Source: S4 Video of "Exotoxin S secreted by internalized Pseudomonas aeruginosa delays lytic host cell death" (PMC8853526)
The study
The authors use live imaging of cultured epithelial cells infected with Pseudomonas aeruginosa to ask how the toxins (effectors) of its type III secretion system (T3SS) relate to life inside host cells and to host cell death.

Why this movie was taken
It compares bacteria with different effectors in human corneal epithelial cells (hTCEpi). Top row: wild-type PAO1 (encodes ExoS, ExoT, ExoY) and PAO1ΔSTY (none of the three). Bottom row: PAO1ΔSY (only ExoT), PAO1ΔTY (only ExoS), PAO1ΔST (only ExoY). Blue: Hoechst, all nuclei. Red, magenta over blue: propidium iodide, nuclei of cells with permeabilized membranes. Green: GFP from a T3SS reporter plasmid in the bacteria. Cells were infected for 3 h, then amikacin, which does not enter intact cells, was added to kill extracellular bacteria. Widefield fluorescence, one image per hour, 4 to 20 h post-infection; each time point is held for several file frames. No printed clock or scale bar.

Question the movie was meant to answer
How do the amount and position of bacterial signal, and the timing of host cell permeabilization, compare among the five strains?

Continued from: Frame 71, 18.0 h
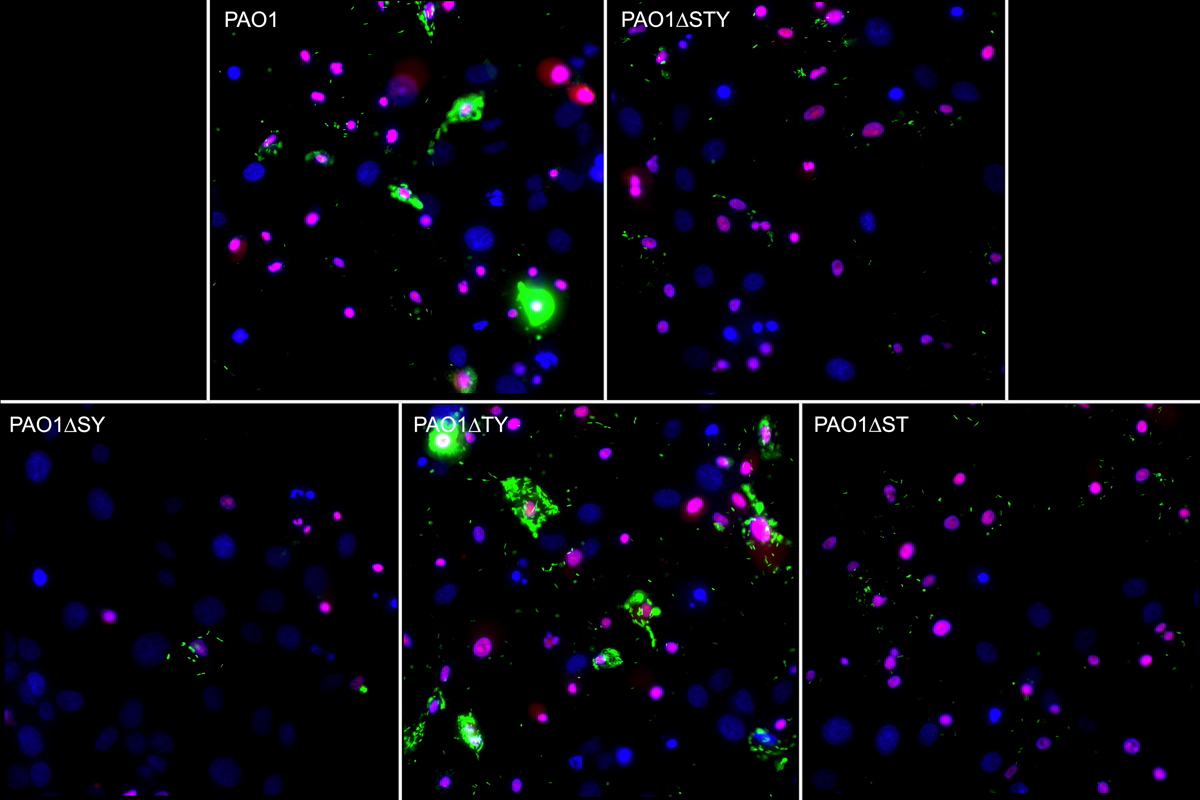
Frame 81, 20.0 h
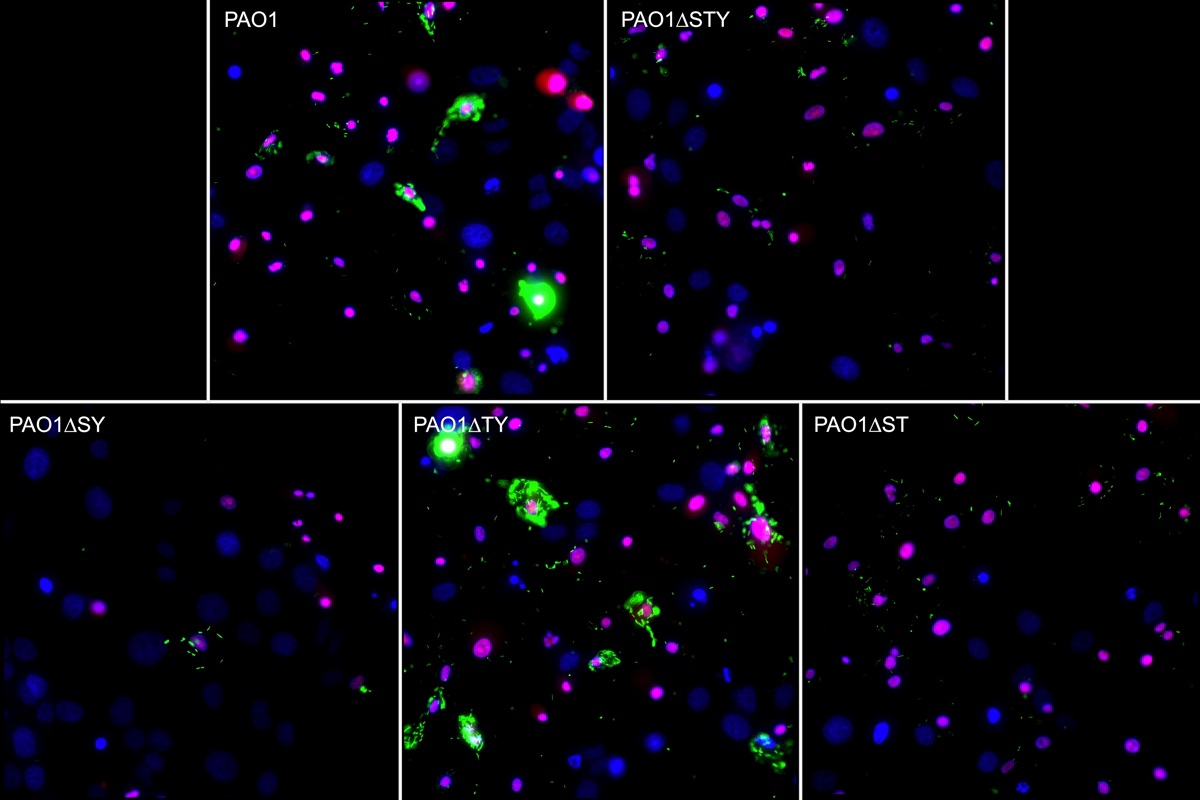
The infection ends with little further bacterial growth, while scattered hosts continue to die. About three wild-type-infected nuclei admit propidium iodide without dense GFP nearby. One, unchanged in size through 18 h, shrinks by about a quarter by 19 h with only a trace of dye and is clearly permeabilized by 20 h, so its condensation began about an hour before full membrane failure.

In ΔSY, the paired nuclei that condensed from 17 h while excluding dye now admit it, strengthening the case for apoptosis-like death followed by lysis. Another ΔSY survivor completes division, with two daughter chromatin masses by 19 h. ΔSTY loses about two more hosts, and a cluster of nuclei blurs, probably as dying cells detach. ΔST barely changes.

The dead spread ΔTY host packs its bacteria tighter without obvious gain; the loaded host near the field's lower edge shows no clear dye entry.

Across these single fields, roughly two-thirds of visible nuclei are now permeabilized in every strain except ΔSY, where about a quarter are. ExoS alone is enough for conspicuous bacterial expansion and changes when hosts die more than how many die. ExoT alone spares most hosts without expansion, perhaps through low uptake or confinement in vacuoles; ExoY alone resembles no effectors, with early permeabilization and stalled bacteria.

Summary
Corneal epithelial cells take up *Pseudomonas*, and the T3SS effectors then influence whether the bacteria thrive and when the host membrane fails. At 4 h, ΔSTY and ΔST fields already hold eight to ten permeabilized nuclei each, many near T3SS-on bacteria. These deaths roughly double by 6 h. GFP about doubles too, mainly around hosts still closed at 4 h, then levels off and declines, probably because amikacin enters the leaky hosts. Wild-type and ExoS-only (ΔTY) bacteria start sparse, yet their GFP rises more than tenfold by 6 h and they fill several hosts by 12 h, while many of those hosts still exclude propidium iodide. This fits intracellular replication, although rising T3SS expression may contribute. Loaded hosts then contract or round and become permeabilized at different times: four ΔTY hosts between 8 and 10 h, four wild-type hosts together at 11 h, three more ΔTY hosts by 13 h and a spread ΔTY host by 16 h. Their bacterial populations mostly stop expanding. With ExoT alone (ΔSY), most hosts stay intact and bacteria remain few. By 20 h, roughly two-thirds of nuclei are permeabilized in all fields except ΔSY (about a quarter), while a few survivors in the wild-type, ΔTY and ΔSY fields have divided.

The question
The movie answers partly. ΔTY shows the most bacterial signal, spread through cell bodies and processes, followed by wild type, with fewer packed hosts. ΔSTY and ΔST bacteria remain scattered rods near permeabilized nuclei; ΔSY bacteria are largely confined to one or two hosts. Permeabilization is early with ΔSTY and ΔST, later but finally as common with wild type and ΔTY, and least frequent with ΔSY. The 4 and 8 h frames show the early contrast, 11 to 12 and 16 h the delayed deaths, and 20 h the final state. ExoS alone therefore suffices for expansion with delayed death; ExoY alone does not. One field per strain, unseen T3SS-off bacteria and unequal uptake or vacuole exit prevent quantitative ranking or a mechanism.

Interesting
1. Some ExoS-only hosts retract or round before admitting propidium iodide (the spread host shortens from 14 h, with a trace of dye at 15 h and clear entry at 16 h). Packed hosts also gather cytosolic signal in the nuclear-dye channel and lose it as propidium iodide enters, which suggests their membranes were closed until then. ExoS may dismantle actin and adhesion before lysis. I am fairly confident of the order, less of the cause or of what that signal is. Live actin and membrane markers with ExoS mutants lacking RhoGAP or ADP-ribosyltransferase activity would test it.

2. Death may take more than one form. Many early permeabilized ΔSTY and ΔST nuclei remain oval and fairly large, whereas several late wild-type and ΔSY nuclei condense one to three hours before dye entry. This could separate pyroptosis-like lysis from apoptosis-like death with secondary lysis. Confidence is moderate to low. Other work in corneal cells found that caspase-4 loss slows death from effector-null bacteria but not from wild type (PMC10597407); caspase-3 reporters and gasdermin D knockouts could test the late deaths.

3. Many hosts die without visible T3SS-on bacteria, including wild-type hosts late in the movie. Background death is an unlikely main cause: in a companion movie from this study uninfected corneal cells admit no dye, while in another T3SS-off ΔexsA bacteria kill many cells. T3SS-off bacteria in vacuoles, known to kill partly through caspase-4 (PMC10597407), are a good candidate; earlier injection or neighbour signals remain possible. The observation is firm, the cause open. Constitutively fluorescent bacteria and an effector-injection reporter would help.

